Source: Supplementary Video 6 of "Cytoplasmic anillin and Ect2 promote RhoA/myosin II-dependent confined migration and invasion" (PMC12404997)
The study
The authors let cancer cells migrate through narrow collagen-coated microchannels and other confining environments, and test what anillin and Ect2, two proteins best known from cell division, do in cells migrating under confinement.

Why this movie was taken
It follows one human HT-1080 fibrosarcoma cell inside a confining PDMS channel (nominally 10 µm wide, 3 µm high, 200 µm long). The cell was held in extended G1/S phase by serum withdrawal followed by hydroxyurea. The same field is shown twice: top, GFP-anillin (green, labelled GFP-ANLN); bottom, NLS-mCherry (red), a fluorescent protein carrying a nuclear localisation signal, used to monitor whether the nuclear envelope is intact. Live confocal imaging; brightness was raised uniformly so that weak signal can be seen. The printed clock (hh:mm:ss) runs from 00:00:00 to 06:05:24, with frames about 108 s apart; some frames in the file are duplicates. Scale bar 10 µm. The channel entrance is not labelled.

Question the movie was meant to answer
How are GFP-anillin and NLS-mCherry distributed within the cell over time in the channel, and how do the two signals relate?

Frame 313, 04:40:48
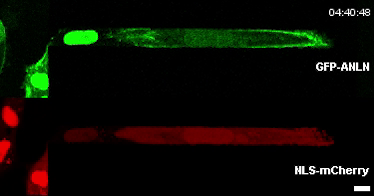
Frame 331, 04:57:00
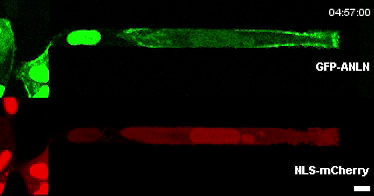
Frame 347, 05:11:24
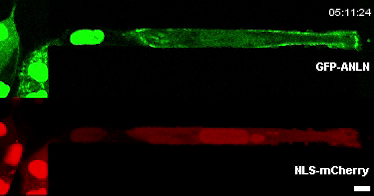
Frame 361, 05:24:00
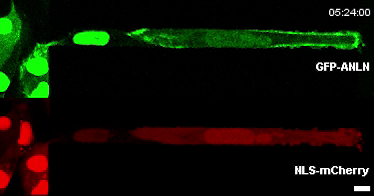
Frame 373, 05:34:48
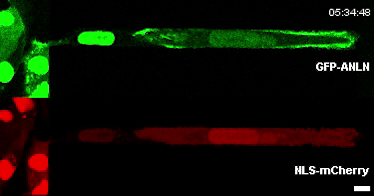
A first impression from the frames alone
The nuclear bud empties one frame before the main nucleus, so it may be a partly separate compartment that breaks first. Seen: at 04:39:00 and again at 05:34:48 the bud loses NLS-mCherry contrast while the main nucleus stays bright. The nucleus drops in the next frame, at 04:40:48 and 05:36:36. A dark cleft separates the two in several frames. Inference: the breach is in the bud, and a narrow neck delays drainage of the nucleus by up to about 108 s. That is slow for free diffusion of a small protein over a few µm, so the neck may be tight, or chromatin or membrane may plug it. At other leaks bud and nucleus dim in the same frame, so neck resistance or break site may vary.

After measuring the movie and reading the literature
Nuclear bud empties before the main nucleus
In one cancer cell squeezed in a narrow channel, the nucleus leaks again and again, and in three of 19 leaks a frame caught a small front bud already half drained while the main nucleus was still about 90% full, as if a narrow neck joined the two.

What cannot be tested comes first: no envelope, lamin or DNA marker is present and frames are 108 s apart, so the breach itself, the neck's contents and the true drainage speed are unseen.

In this one fibrosarcoma cell the nucleus, with a rounded bud on its leading side, loses and regains NLS-mCherry repeatedly. I scored 19 leak onsets. Both reported events are real: at 04:39:00 and 05:34:48 the bud has lost about half its signal above cytosol while the nucleus keeps 87-90%; one frame later the nucleus is at 42-48%. A third, weaker case is at 02:25:48. So a drained bud beside a nearly full nucleus is seen in 3 of 19. Less strictly, the bud was more depleted than the nucleus in 17-18 of 19, or 15 of 19 without background subtraction; frame 293 shows the reverse. Cytosol on the bud side brightened more than behind the nucleus in 18 of 19. Bud area and GFP are nearly steady at the two main events, which argues against focus or shape change; in the third, GFP also fell.

I infer that the envelope opens in or beside the bud and that the nucleus drains through it. A drainage model gave a test of the neck. A freely open front end predicts a front-to-rear difference of about 0.44 at 10% loss; the three frames show 0.05-0.07. Exit is therefore restricted. Because the drained bud remains above cytosol, neck and breach probably share the resistance. The first reader's timing argument is weaker: 108 s is the sampling interval, and free diffusion along a 28 µm nucleus also takes tens of seconds. Varying break sites need not be invoked.

Support elsewhere is thin. In Video 11 the bud lost a larger share in 4 of 5 leaks, one marginally, with no bud-first frame. Video 5 shows no bud and Video 7 is too slow.

The source paper already holds the main idea. Extended Data Fig. 6 draws a front nuclear bud opening at its tip, and the text links nuclear blebbing to rupture. Fig. 2l shows repeated ruptures in what looks like this cell, and Extended Data Fig. 4 quantifies the nucleus, not the bud. Bursting, NLS-filled blebs in confinement are known (PMC12933115), as is repeated rupture of one bleb (PMC13761373). What is left is a kinetic detail from one cell: the bud drains ahead of a nucleus whose exit is restricted. Imaging at 1-5 s with BAF or cGAS, and bleaching the bud, would decide it.

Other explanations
1) Focus, thickness or bud-shape shift. AGAINST: cytosolic red rises in the same frames; bud GFP falls only about 6% at frames 311 and 373; bud area steady; brightest-patch measure agrees. FOR: bud GFP fell 25% at frame 163, and bud area shrinks in several other leaks (e.g. 68 to 47 at 237). About 4% for all three cases; more for frame 163 alone.
2) Duplication, splicing, display scaling. AGAINST: clean doubled frames; bud, nucleus and cytosol move differently within one frame. About 1%.
3) Breach at the front, free diffusion, no special neck. FOR: compatible drain time. AGAINST: predicts a front-rear difference of about 0.44; 0.05-0.07 is seen. A small hole in a bud freely joined to the nucleus would also keep the nucleus flat, but would not make the bud emptier than the nucleus. About 8%.
4) Breach at the bud's base or elsewhere on the front, with the bud losing content secondarily. Not excluded for lack of a breach marker. AGAINST a distant breach: leak side and the emptier bud. About 12%.
5) Bud sealed off, two independent ruptures one frame apart. AGAINST: needs the coincidence in 3 of 19, and both compartments drop at almost every leak. About 4%.
6) Chromatin or membrane plug in the neck: untested.

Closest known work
Nearest, PMC12933115 (opened, passages): in confined 1205Lu melanoma cells, NLS-filled blebs in outer/ER membrane grow until they burst and release mCherry-NLS and chromatin; a membrane diffusion barrier at the bleb neck is mentioned as one possible reason for inner-membrane protein exclusion. Same: the bleb is the rupture site. Differs: no bud-versus-nucleus drainage order in the passages read.
PMC13761373 (opened, passages): multiple ruptures in the same nuclear bleb by NLS-GFP; HT1080 blebs mostly precede rupture. Same: repeat rupture site. Differs: bleb and body kinetics not separated in the passages read.
PMC12583611 (opened, passages): HT1080 NE rupture in channels and nuclear actin; nothing on bud drainage found.
PMC12669966 (abstract only): ruptured blebs lose lamin B1.
PMC4833568 could not be opened; older confinement papers may show bleb-first loss.
Left as new: in one cell, snapshots of the bud drained ahead of the nucleus (3 of 19), and a flat nuclear profile that points to restricted exit.

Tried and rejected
Focus/shape artefact, duplicated frames and saturation. Alternative backgrounds: 18/19 with rear or mean cytosol, 15/19 with none. Alternative bud measures: 17/19 and 18/19. Pixel-sum mass balance: fixed boxes too coarse; at frame 163 the bud box did not fall at all (16393 to 16405) although front cytosol rose, so it neither supports nor refutes. Statistical test of each nuclear gradient: not significant alone. Bud drops not counted as leaks: frame 137 (-17, probably cleft-detection error in a tiny bud) and frame 291 (-8.5, no cytosol rise, one frame before a leak). A first Video 11 ratio gave the same 4 of 5, redone by share lost. A sub-micrometre neck-width estimate in the first draft was dropped as too uncertain. The reading of 108 s as the true delay was rejected.

